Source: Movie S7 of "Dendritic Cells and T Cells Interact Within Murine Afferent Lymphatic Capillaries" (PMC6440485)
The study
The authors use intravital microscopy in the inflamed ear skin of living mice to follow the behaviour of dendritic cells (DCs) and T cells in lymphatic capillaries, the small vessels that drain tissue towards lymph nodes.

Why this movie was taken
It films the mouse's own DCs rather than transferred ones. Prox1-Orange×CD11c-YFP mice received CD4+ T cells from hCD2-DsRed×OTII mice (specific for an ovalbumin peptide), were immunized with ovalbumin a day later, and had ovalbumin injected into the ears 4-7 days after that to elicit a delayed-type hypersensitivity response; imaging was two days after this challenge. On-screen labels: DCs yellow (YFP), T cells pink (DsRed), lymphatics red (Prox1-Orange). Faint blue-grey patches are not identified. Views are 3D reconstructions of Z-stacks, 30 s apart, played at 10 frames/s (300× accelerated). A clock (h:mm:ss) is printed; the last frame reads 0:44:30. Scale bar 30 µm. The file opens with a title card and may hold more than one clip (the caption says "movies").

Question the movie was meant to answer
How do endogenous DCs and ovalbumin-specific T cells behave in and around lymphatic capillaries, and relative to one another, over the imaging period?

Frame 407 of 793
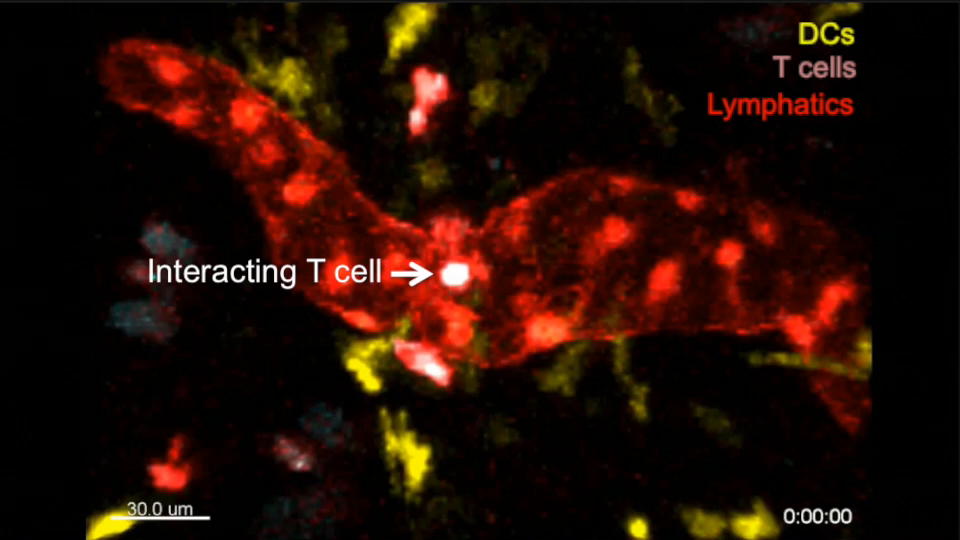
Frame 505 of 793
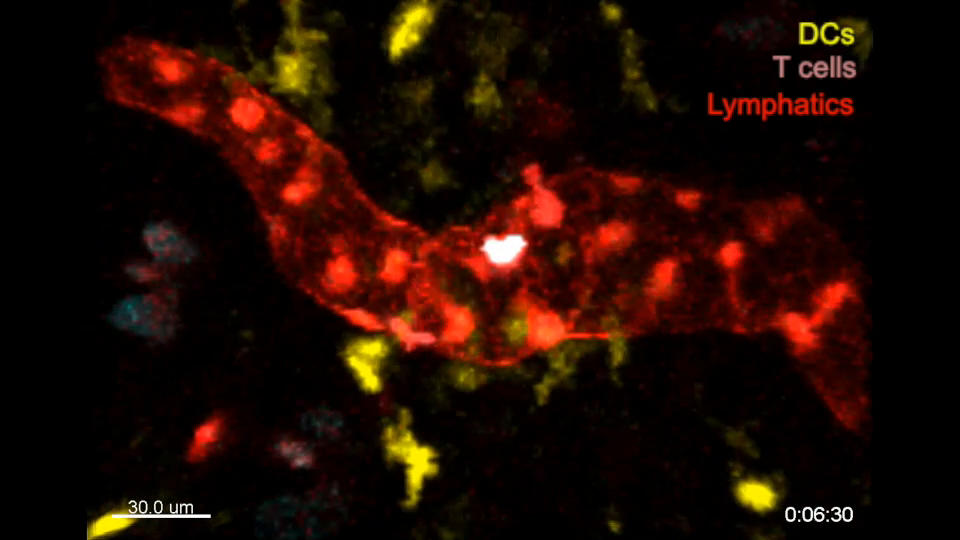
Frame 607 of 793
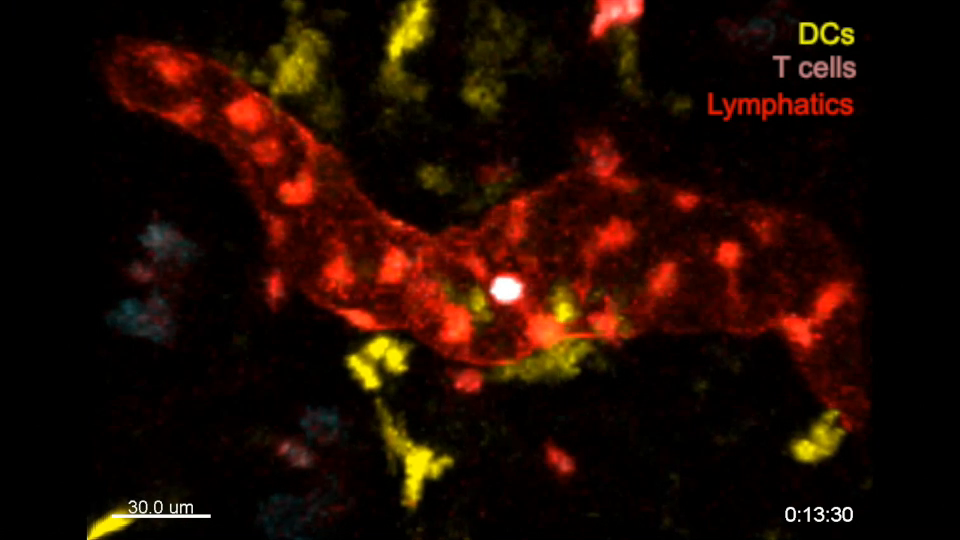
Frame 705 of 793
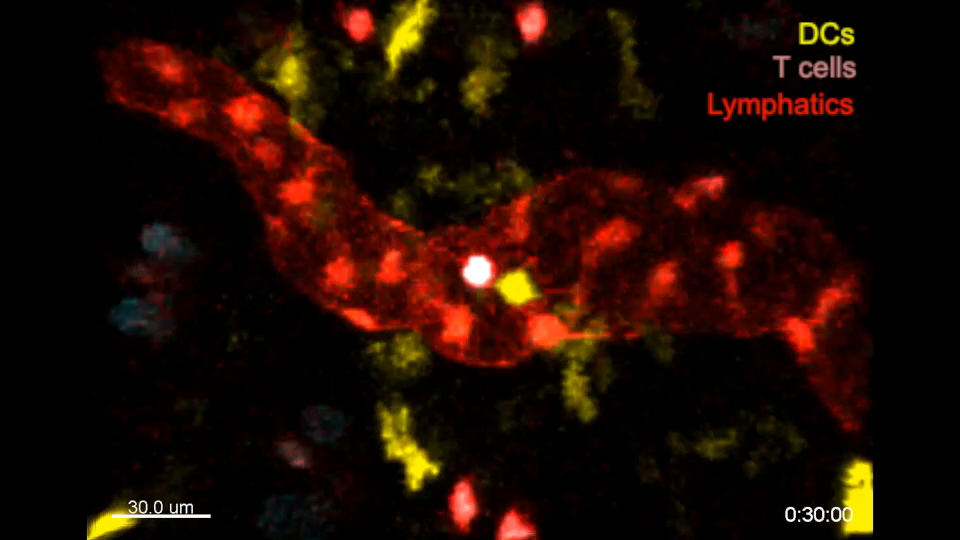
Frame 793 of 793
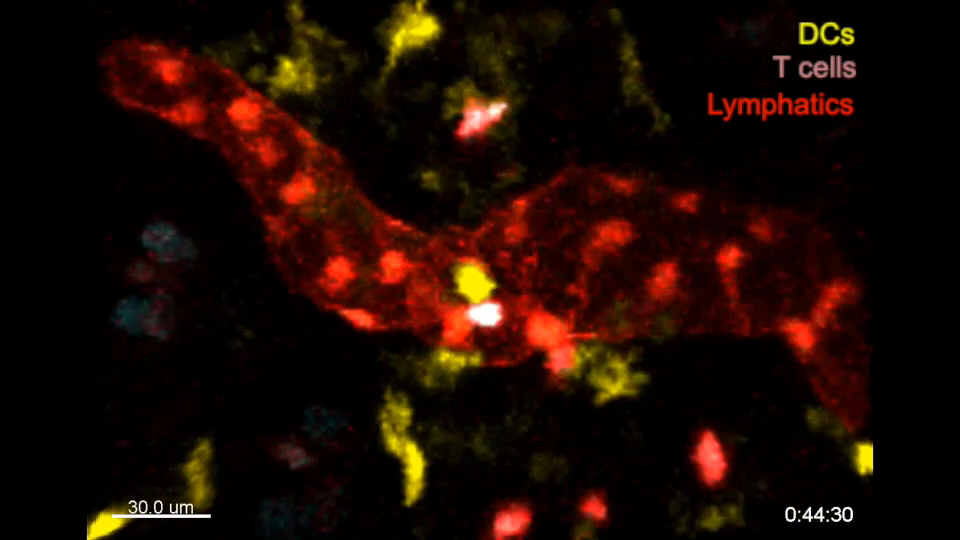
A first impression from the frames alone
One pocket at the vessel notch seems to hold both the T cell and the DC. Seen: the named OTII cell is motile but stays within roughly 25-30 µm of the notch for the whole 44:30, although the wide segment beside it is open. The bright DC stops there too once it arrives. Curved Prox1-Orange lines run inside the outline at this place, as if two wall surfaces overlap or a fold crosses the lumen. The T cell was confined before clear contact with the bright DC. Inference: a fold, branch point, slow-flow recess or local patch of ICAM-1 or chemokine could be a meeting site that makes DC-T cell encounters likely, independent of antigen. A dim YFP cell nearby could instead have held the T cell first.

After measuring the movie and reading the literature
Do folds in lymph vessels trap immune cells?
In one skin lymph vessel, one T cell and then one dendritic cell stay close to a real fold-like or overlapping structure, but their wandering is about as wide as slow crawling predicts, so a trapping pocket is not shown and only a loose one remains possible.

Two tests that would settle this could not be run: sections of the Z-stack through the structure, and dwell against vessel shape for many unselected cells. What follows concerns one T cell and one dendritic cell in one vessel.

The observation holds. Over 89 time points the named T cell crawled at 5.1 um/min along a 224 um path, yet stayed within 15.0 um of its mean position. Drift was below 1 um. The dendritic cell first touched it at 21.5 min and then stayed within 8.9 um of its own mean. The T cell was already local before touch. The internal lines are real: a median over time shows static arcs and a brighter doubled strip. The T cell lay between the arcs in 89 of 89 points, the dendritic cell in 62 of 66. A flat projection cannot tell a fold, a valve or two overlapping vessel surfaces apart.

A holding pocket does not follow, though a loose one is not excluded. Walks rebuilt from the T cell's own steps are as compact in 16-19% of runs. The test reliably finds simulated traps of 6-10 um radius but misses most of 13-15 um. One measurement points the other way: the T cell's mean squared displacement at 24 min is 75 um2 against about 300 expected (P about 0.03, one of four lags, uncorrected). In clip 1, in a stretch without such arcs, a T cell and a dendritic cell kept radii of 14.8 and 17.5 um, neither unusual (P=0.57 and 0.71), so this degree of staying does not require a fold. Other movies show long-staying cells at bends and junctions and also in plain stretches or blunt ends, but the fields were selected and not scored.

Antigen-driven holding cannot explain the early locality, and touch filled 26 of 46 later points (37 of 46 at a 3 um limit). The dim YFP cell was mostly 4-17 um away before 13 min.

The paper reports arrest, clustering and lone immotile cells (Figures 1, 3 and 4 viewed) but, in what I read, not vessel shape. PMC12584878 reports valves near capillaries in human skin, notes them in mouse skin, and proposes that they guide crawling leukocytes. What remains as new is a single example without a demonstrated cause; I give the soft-niche reading about 13%.

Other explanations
1. Fold, valve or overlap as soft trap or meeting site (about 16%). For: real arcs; T cell 89/89 and DC 62/66 between them; locality before contact; MSD plateau at 24 min (P about 0.03). Against: maximum radius ordinary; DC crosses the right arc in projection, whole-track P=0.87; similar radii in clip 1 without arcs; DC_low there also has a low 24 min MSD (P=0.088) (26, 39).
2. Antigen-dependent mutual holding after 21.5 min as cause of later dwell (about 12%). For: MHCII-dependent long contacts with peptide-pulsed DCs (Figure 3). Against: T cell equally local earlier and no tighter afterwards (11.9 then 13.3 um); touch 26/46 points; endogenous contacts >30 min are 5% (5, 8). Cannot explain the early locality. Fragmented touch is threshold-dependent (37/46 at 3 um).
3. The dim YFP cell held the T cell first (about 4%). Against: gaps mostly 4-17 um before 13 min (33); a process below threshold is not excluded.
Structure: two overlapping vessel surfaces, a fold, or a valve; a flat projection cannot decide. Local ICAM-1 or chemokine: untested.

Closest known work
PMC6440485 (source, opened): same arrest, clustering and intralymphatic DC-T contact; no link to local vessel shape in what was read.
PMC12584878 (2025, opened at passages): nearest idea. Valves near blind-ended capillaries in human dermis and in pre-collectors of mouse skin; proposes they guide crawling leukocytes. No live dwell data at valves in passages read.
PMC12648505 (2025, opened at passages): valves at capillary/pre-collector junctions in mouse skin; structure only.
PMC8161367 (review, same group, opened at passages): slow flow, hours of arrest or patrolling.
PMC6426755 (review, opened at passages): ICAM-1 and CCL21 crawling and arrest; no valve or fold dwell.
PMC11837973 (opened at valve passages): live lung collecting valves; different vessel.
Left as new: one example of one T cell and one DC dwelling by an internal wall structure, with no demonstrated cause.

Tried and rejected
Drift or repeated frames: rejected (2, 9). First tracking pass sampled some time points twice (4); redone (16). Tight trap (10 um radius or less): not supported for the T cell (20, 26, 39). Dim YFP cell as early holder: not supported (33). A transient pink T cell near the notch (10, frames 501-531) leaves, depth unknown, not counted. Occupancy maps of movies 6 and 8 (27): clusters at a bend and a junction, also in a straight branch; no statistic. Clip 1 tracks used looser thresholds: T_low found in 55 of 90 points and DC_up (maxR 24.9 um) wandered outside the likely lumen, so both were dropped; T_up had 9 ambiguous frames, largest step 5.4 um (20, 39).

